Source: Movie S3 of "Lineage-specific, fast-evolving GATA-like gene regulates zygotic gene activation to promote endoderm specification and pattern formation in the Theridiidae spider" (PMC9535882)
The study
The authors compare RNA from cells taken from different regions of early embryos, choose 19 candidate genes, and knock each down by parental RNAi (double-stranded RNA injected into the mother) to see what it does in early development.

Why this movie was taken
To follow individual cells after knockdown of one candidate, g26874 (named fuchi). Left panel: wild-type embryo; right panel: g26874 (fuchi) pRNAi embryo. Live embryos were filmed under oil with a stereo microscope; no fluorescent marker is mentioned for this movie. The small white and yellow dots are probably tracking marks on cells; their colour code is not given. In normal development a single-layered blastoderm gives rise to a germ disc in one hemisphere, the embryonic side; the opposite side is abembryonic. Clocks show time since recording began, apparently days:hours:minutes, with about 10 min between frames; the left ends at 01:19:10, the right at 01:16:10. Scale bar 100 µm.

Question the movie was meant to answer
How do individual cells move over time in the knockdown embryo compared with wild type?

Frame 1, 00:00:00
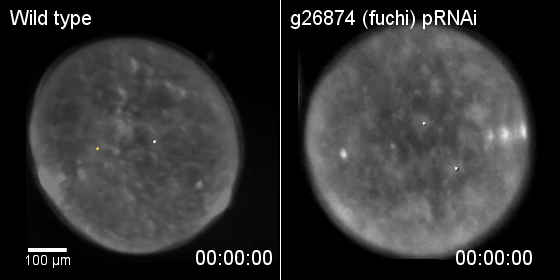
Each embryo is a yolk-filled sphere whose development takes place at its surface. In this spider, early nuclei divide within the yolk and reach the periphery with their cytoplasm, forming a single-layered blastoderm. Normally this nearly uniform sheet then becomes asymmetric: cells on the embryonic side gather into a dense germ disc, from which the body forms, while abembryonic cells stay sparse and spread over yolk. Making a disc therefore requires cells to acquire regional identities and to change their spacing, shape and position.

The experiment asks whether cells still make these movements when fuchi is depleted. Double-stranded RNA given to the mother reduces the transcript in her eggs, so the gene's function can be compromised from the earliest stages.

At this starting point neither embryo shows a condensed disc or a clear embryonic–abembryonic boundary. Without a fluorescent label, contrast comes from light scattered by cells and yolk. In the knockdown, the two tracked points lie on diffuse pale patches, probably nuclei with surrounding cytoplasm. The wild type shows only a streaky texture without separable patches, so its nuclei probably still lie deeper and it may be at an earlier cleavage stage. The two embryos need not be age-matched, and this single frame cannot reveal a knockdown effect.

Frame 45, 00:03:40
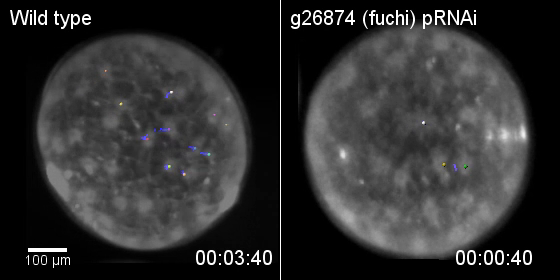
The wild-type embryo is in its cleavage phase, multiplying nuclei with little net migration. One tracked nucleus becomes two by about 1 h 15 min and four by about 2 h 25 min. By 3 h 40 min at least three of those four have divided, with sisters moving apart. The roughly 70-minute spacing suggests rapid, fairly synchronous cycles. Pale patches also become more numerous and distinct, probably as nuclei with their surrounding cytoplasm collect beneath the surface. That separation could come from spindle elongation followed by spacing through the shared periphery.

The knockdown clock stays at zero for about three hours of wild-type time, apparently to match stages, so this pause is not developmental arrest. Within its first 40 minutes, one tracked cell is replaced by two flanking daughters and pale patches sharpen, so division continues despite fuchi depletion. Wild type therefore entered the recording about three hours younger, probably well before blastoderm formation.

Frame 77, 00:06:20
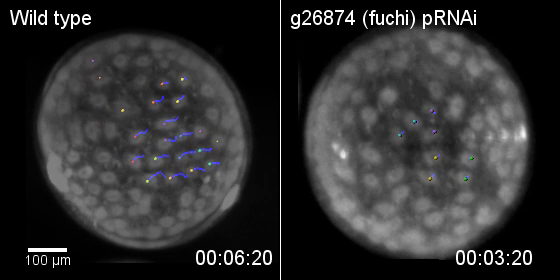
Both embryos complete another round of division and their surfaces begin to resolve into a blastoderm. In wild type, the last laggard of the previous round divides at about 4 h, and most tracked units then split between about 4 h 40 min and 5 h 55 min. Neighbours are staggered by tens of minutes, and this cycle is longer than the roughly 70 minutes I noted, so synchrony is loosening. Diffuse patches become compact, regularly spaced ovals, probably as cells reach the surface and settle into the sheet. Cellularisation itself is reported earlier in this species, at around 16 nuclei (PMC4982120), so the sharpening need not mark membrane closure, which this light cannot show.

Fuchi-depleted cells also keep cycling: two starting units become four by 1 h and eight by about 3 h, with similar rounding and spacing. Fuchi knockdown therefore causes no obvious block to proliferation or blastoderm assembly.

After 5 h 55 min, wild-type cells all shift about 30 µm the same way, untracked neighbours included, while the outline stays put. This is probably the embryo turning within its envelope, rather than individual migration; a sheet-wide movement is also possible. Knockdown cells show no such shift, but neither embryo has a disc yet.

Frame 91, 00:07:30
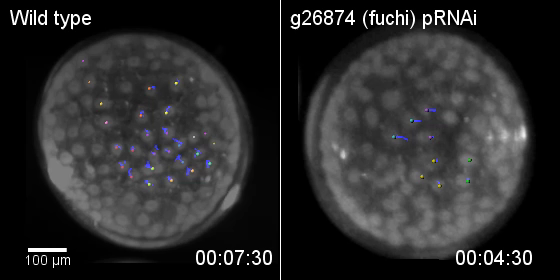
Both embryos continue a now asynchronous round of division, and neither has begun disc condensation. In wild type, about six of the 21 tracked cells divide between roughly 6 h 30 min and 7 h 20 min, while the others wait, so cell cycles are becoming locally independent, probably as they lengthen. Fuchi-depleted cells remain division-competent: one of eight tracked cells becomes two by 4 h 20 min. Most of these had divided recently, so one division does not show slower cycling.

Wild-type cells no longer move together: lower tracked cells almost hold position, whereas several upper ones move 30–45 µm toward them. Rigid turning alone fits this poorly; division and local respacing probably contribute. Three knockdown cells shift one way, then back, for a net displacement of about 15 µm or less.

A dark crescent opens between the knockdown embryo and its envelope, resembling wild type's earlier gap. The embryo is probably contracting as fluid fills the perivitelline space, although it could have shifted inside its envelope.

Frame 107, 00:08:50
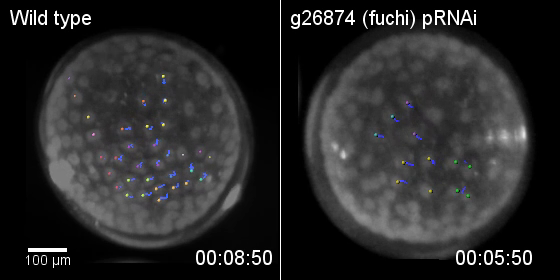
Both embryos keep adding blastoderm cells, and much of the cells' movement is shared by the whole sheet rather than directed by each cell. In wild type, about six tracked cells divide, both in the sparse upper region and in the denser lower group. Their daughters spread apart, by roughly 60 µm in the uppermost pair. Most tracked cells also travel about 40–60 µm in a similar direction while the envelope stays put. The path bends partway, and lower cells now join in, unlike in the previous interval. This probably means the embryo is turning intermittently inside its envelope.

Fuchi-depleted cells behave comparably. Three of nine tracked cells divide, one by 4 h 50 min and two neighbours by 5 h 50 min, giving twelve. Many shift about 45–60 µm the same way, but those near the dividing pair move much less, so division and local spreading probably add to any turning.

Neither sheet has formed a recognisable disc, so the movie does not yet reveal a knockdown defect.

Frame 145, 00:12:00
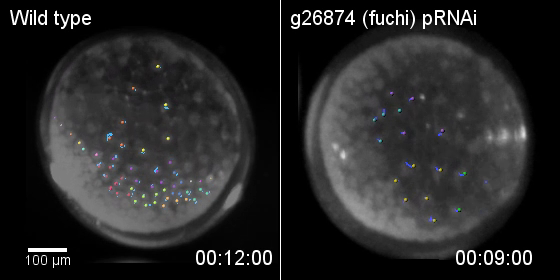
The wild-type blastoderm is becoming asymmetric as its germ disc begins to condense. Tracked cells in the lower group nearly double through division, yet occupy a slightly smaller area. Cells at that group's upper edge descend by up to about 60 µm while its lowest cells move only about 15 µm, so the group shortens toward the disc side. The uppermost cell moves slightly the opposite way and the upper cells remain sparse, probably as future abembryonic cells flatten over yolk. The crowded lower-left domain brightens, probably because its cells thicken. Shared drift continues until about 10 h 55 min, then subsides while crowding persists, so turning alone cannot explain this; curvature near the rim exaggerates it somewhat.

Fuchi-depleted cells also divide, about six times among those tracked, but remain widely spaced. Smaller, brighter cells do crowd their left and lower-left margin, so regional asymmetry has begun there too. The tracked cells may lie on the abembryonic side, so their spacing is not yet evidence of failed condensation.

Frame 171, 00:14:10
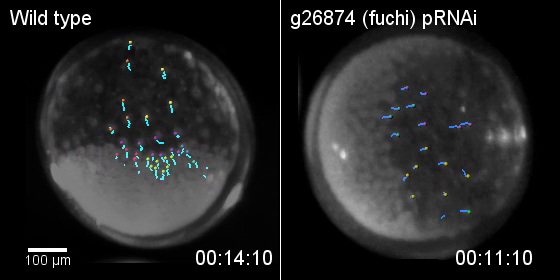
The wild-type blastoderm has now separated into a dense germ disc and a sparse abembryonic field, with a fairly crisp border between them. Disc and abembryonic cells first wheel together, levelling the border by about 13 h 05 min. They then travel the same way, for roughly 70–90 µm in total, while the envelope stays put, so most of this displacement is probably the embryo turning. The rotation brings the disc rim toward us, which should reduce foreshortening and spread its cells apart. Yet the tracked cells remain as tightly packed or tighter, so condensation has probably continued. Fewer disc cells are marked, which reflects tracking rather than cell loss.

In the knockdown, a pale domain also extends from one side, but its margin grades gradually into sparse cells. Most tracked cells drift 15–45 µm away from it, mainly after 10 h, and at least one probably divides. The softer margin may be an early sign of impaired disc formation, although a different viewing angle or a slower pace could explain it.

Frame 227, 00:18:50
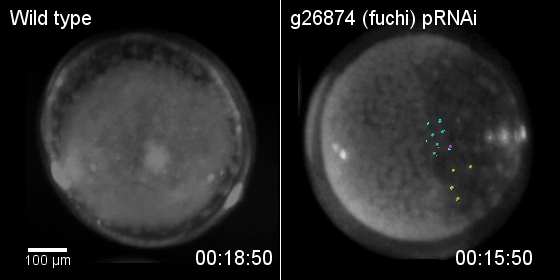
The wild-type germ disc is now establishing its centre. As the embryo turns inside its stationary envelope, the disc comes nearly face-on. A pale spot emerges near its lower margin at about 15 h 20 min, travels with the disc and becomes a compact central patch. In this spider, cells ingress at the disc centre as a visible spot, the primary thickening, linked to the future cumulus (PMC5574703). The spot is probably that cluster scattering more light, although ingression itself is not resolved. Tracks of rim cells end one after another by about 17 h although the rim stays in view, so turning does not explain their loss. In a companion recording with labelled nuclei, rim-side cells slip beneath the disc epithelium; some may do so here, or dense tissue may simply hide them.

Fuchi-depleted cells still divide and condense. Five tracked upper cells beside the pale domain become ten between 11 h 40 min and 12 h 50 min. They then stay packed as a tight surface cluster while the domain spreads to about half the visible face and lower cells move slightly up. This suggests that slower pace or viewing angle contributed to the softer margin I noted. No central spot is visible, but sibling fuchi-depleted embryos filmed disc-on already have one, so it is probably out of view.

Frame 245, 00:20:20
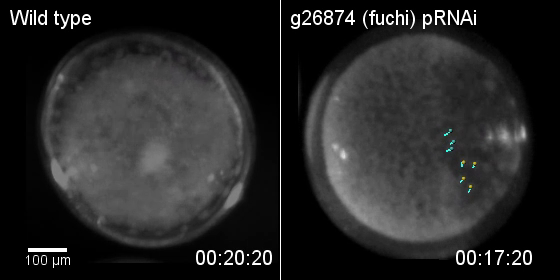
The fuchi-depleted embryo is still rearranging its surface, whereas the wild-type disc has almost stopped turning. Wild type's pale centre shifts less than about 10 µm and perhaps broadens slightly, consistent with more inner cells gathering there, though individual cells are not resolved.

In the knockdown, rim cells still tracked and the edge of the pale domain advance about 40–45 µm toward the sparse abembryonic side, mostly between 16 h 20 min and 17 h, while the envelope stays put. Such shared movement is probably largely the embryo turning. Local compaction is added to it: the outermost of four cells beyond the rim moves only about 15 µm while its inner neighbour moves about 30 µm, so their gap shrinks by a third. Viewing angle alone probably cannot account for that difference.

Fuchi-depleted cells thus still draw together. More of their pale domain is now visible without a compact centre. That does not show failed central thickening: siblings given the same knockdown and filmed disc-on carry a compact pale patch at this clock, so this embryo's centre probably remains out of view.

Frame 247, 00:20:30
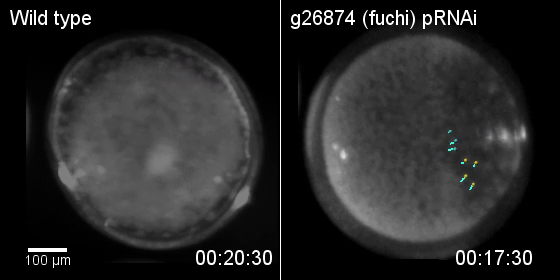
Neither embryo visibly reorganises its cells over these ten minutes. The wild-type disc and its pale centre move about 20 µm, but the envelope and the material stuck to it move equally, so the whole egg has shifted in the field. Relative to the envelope, the centre stays put and keeps about the same size and brightness. This fits a disc that has stopped turning, with its inner cell cluster holding position. Cumulus migration, which in this spider carries those cells from the disc centre toward the rim, has therefore not visibly begun.

In the fuchi-depleted embryo, most tracked rim cells and their outer neighbours advance another 5–8 µm toward the sparse abembryonic side within a stationary envelope. They keep nearly the same spacing, so this is probably the slow tail of the earlier shared turning, with no measurable further compaction. Its pale domain still shows no compact centre, but ten minutes is too short to strengthen the case for a defect.

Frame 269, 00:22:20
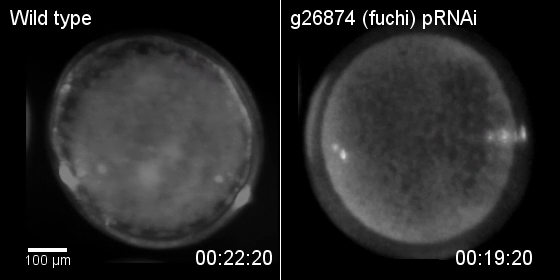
The wild-type cumulus is starting to leave the disc centre. From about 20 h 45 min the pale central patch stretches toward one side. By 21 h 25 min it has separated into a compact leading part and a fainter remnant at its original site. The leading part ends about 50 µm from the start, while surrounding surface texture shows no shared shift in that direction and the disc rim and envelope keep their places. Inner cells are therefore probably moving beneath the sheet, rather than being carried by turning. The remnant fades; it may be cells left behind or overlying tissue relaxing.

Fuchi-depleted rim cells and their outer neighbours advance about 30 µm toward the sparse side by 18 h 20 min, with little change in spacing. Tracking then ends, which does not mean the cells are lost. By 19 h 20 min, finely mottled, closely packed surface fills most of the visible face, leaving a narrow sparse zone with faint rounded cells beside the margin. Turning has probably carried part of that field out of sight, perhaps helped by further convergence. The embryo has also drawn away from its envelope on that side. No compact centre is visible, although disc-on siblings with the same knockdown show one at this clock.

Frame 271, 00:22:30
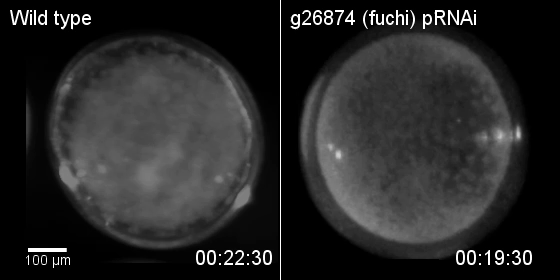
The wild-type cumulus continues its slow migration. The compact leading patch moves about 5 µm in these ten minutes against a stationary envelope, close to its average pace over the preceding two hours, and keeps its brightness. Such a small step would be easy to miss, but its steady direction fits inner cells creeping beneath the disc toward its rim.

The fuchi-depleted egg shifts about 10 µm together with its envelope, so this is not cell migration. Rounded, separated pale spots become clearer near the side toward which the rim had been advancing, probably abembryonic cells with surrounding cytoplasm over yolk. They sharpen in a single step along with the whole-egg shift, so a change in focus or viewing angle is likelier than new cells arriving or a packed sheet dispersing. They confirm that a sparse field persists there. The finely mottled domain still shows no compact centre, but so short an interval adds nothing about whether one exists.

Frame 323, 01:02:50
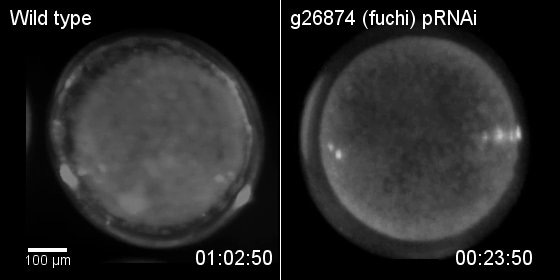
The wild-type disc's inner cells are probably migrating as the cumulus. The pale patch travels about 80 µm unevenly toward the rim and remains recognisable despite repeated fading and brightening. The envelope stays put and the surrounding surface texture moves little and in no common direction, so turning explains little of this. One disc margin retreats slightly, so some reshaping accompanies it. In this spider, the cumulus breaks the disc's radial symmetry and is needed to induce the dorsoventral axis (PMC5574703), but that signalling is not visible here.

The fuchi-depleted sheet swings one way and then back. Its texture, with the large, rounded cells that I took for abembryonic, moves roughly 25–60 µm away from the embryo's edge, mostly before 20 h 50 min. From about 22 h 10 min it reverses, travelling about 60–90 µm back toward that edge by 23 h 50 min. The movement is shared across the visible face inside a stationary envelope, so it is probably turning. It carries many rounded cells to the margin, where they become indistinct; denser tissue closing around a shrinking sparse field could also hide some. No cumulus-like patch appears on this face.

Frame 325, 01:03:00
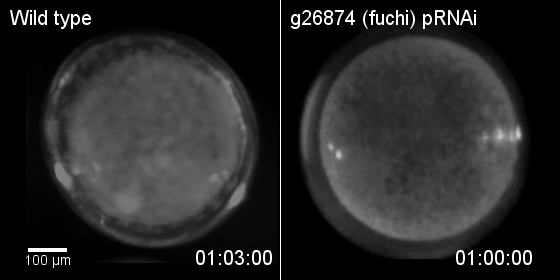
Neither embryo visibly rearranges its cells over these ten minutes. In wild type, the pale patch I interpret as the cumulus moves about 15 µm, but the envelope and the material stuck to it move equally, so the whole egg has shifted. Relative to the envelope, the patch holds its off-centre position and roughly its size and brightness. Its inner cells therefore probably remain clustered, and any migration is too slow to measure here, in keeping with its uneven progress over the preceding hours. The disc's withdrawn margin also shows no clear further retreat.

The fuchi-depleted embryo keeps its outline and position within its envelope. Its mottling softens slightly, and the few rounded cells still discernible near one edge become fainter, but without measurable displacement, so a small change in focus or light scattering is likelier than cells closing over them. The visible face still lacks a cumulus-like patch, though this short interval adds little evidence for a defect.

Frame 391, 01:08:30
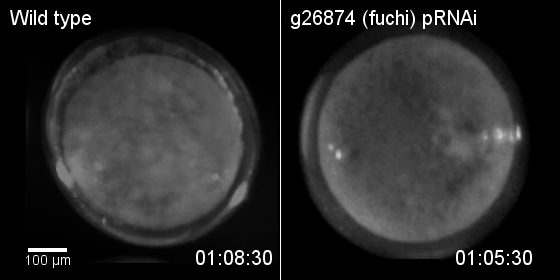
The wild-type cumulus reaches the disc rim and then stops being recognisable. The patch flattens against the margin by about 1 d 04 h 20 min and stays there, still bright, until about 1 d 06 h 15 min. It then fades, and is no longer distinct by about 1 d 08 h. A stretch of rim farther along brightens and extends about 10 µm outward while the envelope stays put. In this spider, arrival of the cumulus at the rim induces the disc to open (PMC5574703). The fading may reflect dispersing inner cells, reduced scattering or slight turning, and no opening is resolved at this site.

In the fuchi-depleted embryo, a pale, irregular structure with dark pockets enters from the margin to which the rounded cells were carried. Its front advances roughly 100 µm, fastest between 2 h 40 min and 3 h 40 min on that clock's second day. Most of the visible surface texture moves about 35–70 µm the same way inside a stationary envelope, so turning largely brings it into view. It may be the last of the sparse field, with yolk showing through gaps. Alternatively it is a disc centre coming apart: in disc-on siblings, the compact patch breaks into a similar branching structure around this time.

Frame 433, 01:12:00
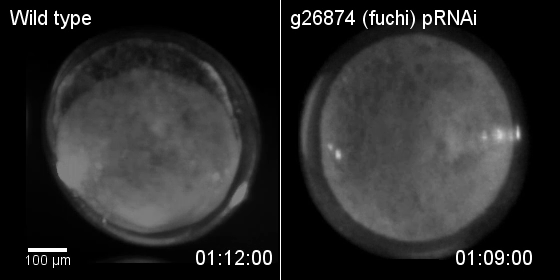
The wild-type germ disc is now changing shape, probably as it converts into a germ band. One edge of the dense tissue withdraws about 35–40 µm, mostly after 1 d 10 h, exposing a widening dark, mottled zone that is probably sparse tissue over yolk rather than fluid, since a thin bright surface still bounds it inside the envelope. This edge lies opposite the cumulus's last visible position, so it need not be the dorsal opening. Surface texture travels about 40–90 µm away from the retreating edge through the middle of the sheet, but only about 25–35 µm near one flank. The margin it approaches brightens and the rim beside the cumulus's last position bulges until it meets the envelope. Some turning probably contributes, but such uneven movement also suggests packed cells thickening toward that side.

The fuchi-depleted embryo stays round, and its surface texture shows little shared movement. Its ragged pale structure loses its dark pockets after about 1 d 07 h and blends into a broad, soft-edged pale zone. Its gaps may be closing, although focus could also hide them. No band-like reorganisation is visible on this face, which suggests delayed or defective axis formation without proving it.

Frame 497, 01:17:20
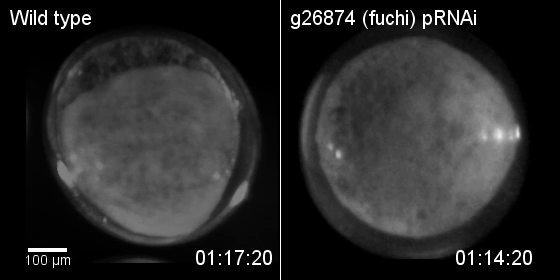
The wild-type embryo keeps remodelling into an asymmetric body, probably as the germ band lengthens. Texture through the middle of the sheet flows about 90–110 µm toward one end, mostly before 1 d 14 h 40 min, while one flank moves only about half as far. The margin at that end extends about 20 µm to meet the envelope by 1 d 12 h 55 min. The flank beside it then flattens, making the outline taper by about 1 d 14 h 40 min. Later the side bulge recedes and dense tissue at one shoulder advances again over the dark zone, while the envelope stays put. Packed tissue may be redistributing tension over the deformable yolk; turning could contribute. Segments are not resolved.

The fuchi-depleted embryo is no longer round, as it was in my last note. Its pale zone gradually brightens and sharpens, and its margin bulges 10–20 µm toward the envelope between flattening flanks. Surface texture moves roughly 20–65 µm toward this zone, mostly after 1 d 11 h 40 min and farthest nearby, while the opposite face becomes darker and mottled. Cells are probably gathering and thickening on one side over exposed yolk, so fuchi depletion does not abolish late tissue rearrangement. This face still shows no clear germ band, which leaves delay and abnormal patterning both possible.

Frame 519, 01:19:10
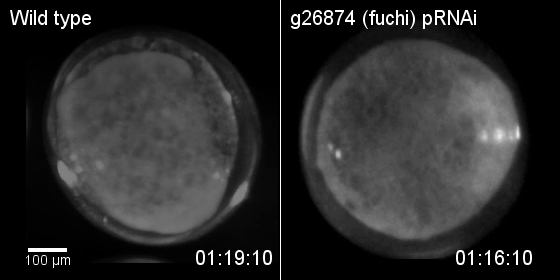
The wild-type germ band is now recognisable as a separate tissue sliding over the yolk. Its smooth, pale edge advances about 35–40 µm toward the side it had retreated from, fairly steadily, while the envelope stays put. From about 1 d 18 h 15 min, it also withdraws from one flank, exposing dark, mottled surface and leaving a rounded lobe. Turning alone could shift the band, but its changing edge suggests that packed cells are also reshaping it. No segments are resolved.

Fuchi-depleted tissue keeps gathering on one side, with texture in much of the face still creeping toward it. Its pale zone becomes somewhat brighter and more sharply bounded, while dark, rounded patches, perhaps large cells or yolk, grow clearer beyond it. Cells therefore still thicken or draw together, but no comparable band appears by the end. In siblings with the same knockdown filmed about eight hours longer, tissue likewise piles up on one side over mottled yolk and no recognisable band follows. Together this favours disrupted axis formation over simple delay, although this embryo's hidden face leaves room for doubt.

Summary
The embryo builds its body from a cell sheet over yolk by regionally changing cell density, then internalising and moving cells. On its own clock, wild type cleaves at roughly 70-minute intervals until about 3 h 40 min. It forms a blastoderm by about 6 h, with increasingly asynchronous divisions. Disc cells crowd together by 12 h and a crisp border separates them from sparse abembryonic cells by 14 h. A pale central cluster, probably the primary thickening, appears at about 15 h 20 min. From about 20 h 45 min it stretches and migrates as the cumulus, covering roughly 130 µm in six hours. It reaches the rim by 1 d 04 h 20 min and fades by about 1 d 08 h. The disc then reshapes into a probable germ band with a distinct edge by 1 d 19 h.

Fuchi-depleted cells, on a clock running 3 h behind, divide and space out comparably until about 6 h. They keep dividing near the rim until about 12 h 50 min and condense by about 16 h, with a softer margin. This face shows no compact centre, but disc-on siblings do. Packed, mottled tissue covers much of it at 1 d 00 h, and one side thickens by 1 d 16 h without a visible band.

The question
The movie answers partly. Early cell movements are similar: at 00:08:50 (knockdown 00:05:50), tracked cells in both embryos divide, spread and share sheet-wide drift. At the rim they may differ. Wild-type tracks end there by about 17 h, perhaps because some cells slip under the disc, whereas a cluster of fuchi-depleted cells stays traceable at the surface and advances toward the sparse side (knockdown 00:17:30). Depletion therefore does not abolish condensation. Later outcomes diverge: wild type has a central cluster at 00:20:30, off-centre at 01:03:00, and a band-like edge at 01:19:10. No cumulus migration or band appears on the knockdown's visible face. Individual paths behind these differences remain unresolved, because tracking ends before them, turning adds to displacement, and each condition shows one embryo from one side. Siblings filmed eight hours longer still lack a band, which makes simple delay less likely.

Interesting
1. Both embryos show intermittent, shared cell drift inside a stationary envelope, and the knockdown sheet even reverses direction after 22 h. The embryo probably turns, perhaps driven by uneven surface tension. I am fairly confident of turning, not of its cause. Light-sheet tracking of nuclei and yolk, with and without myosin inhibition, would test this.

2. Fuchi may be needed less to form the central cluster than to keep it together or let it migrate. Disc-on fuchi siblings form a compact central patch that later breaks into a branching structure without visibly reaching a rim, whereas wild type's patch reaches the rim largely intact. Confidence is moderate for the break-up and low for the mechanism. Cumulus and endoderm markers, with live imaging of labelled nuclei viewed disc-on, could separate lost identity from failed migration.

3. Wild-type rim cells stop being traceable as the disc border sharpens, while fuchi-depleted ones stay clustered beside a soft margin. Failure to internalise at the rim could leave cells at the surface and blur the border. Confidence is low, since dense tissue can also hide tracked cells. Confocal tracking of labelled nuclei around the rim in both conditions, with mesoderm and endoderm markers, would test this.

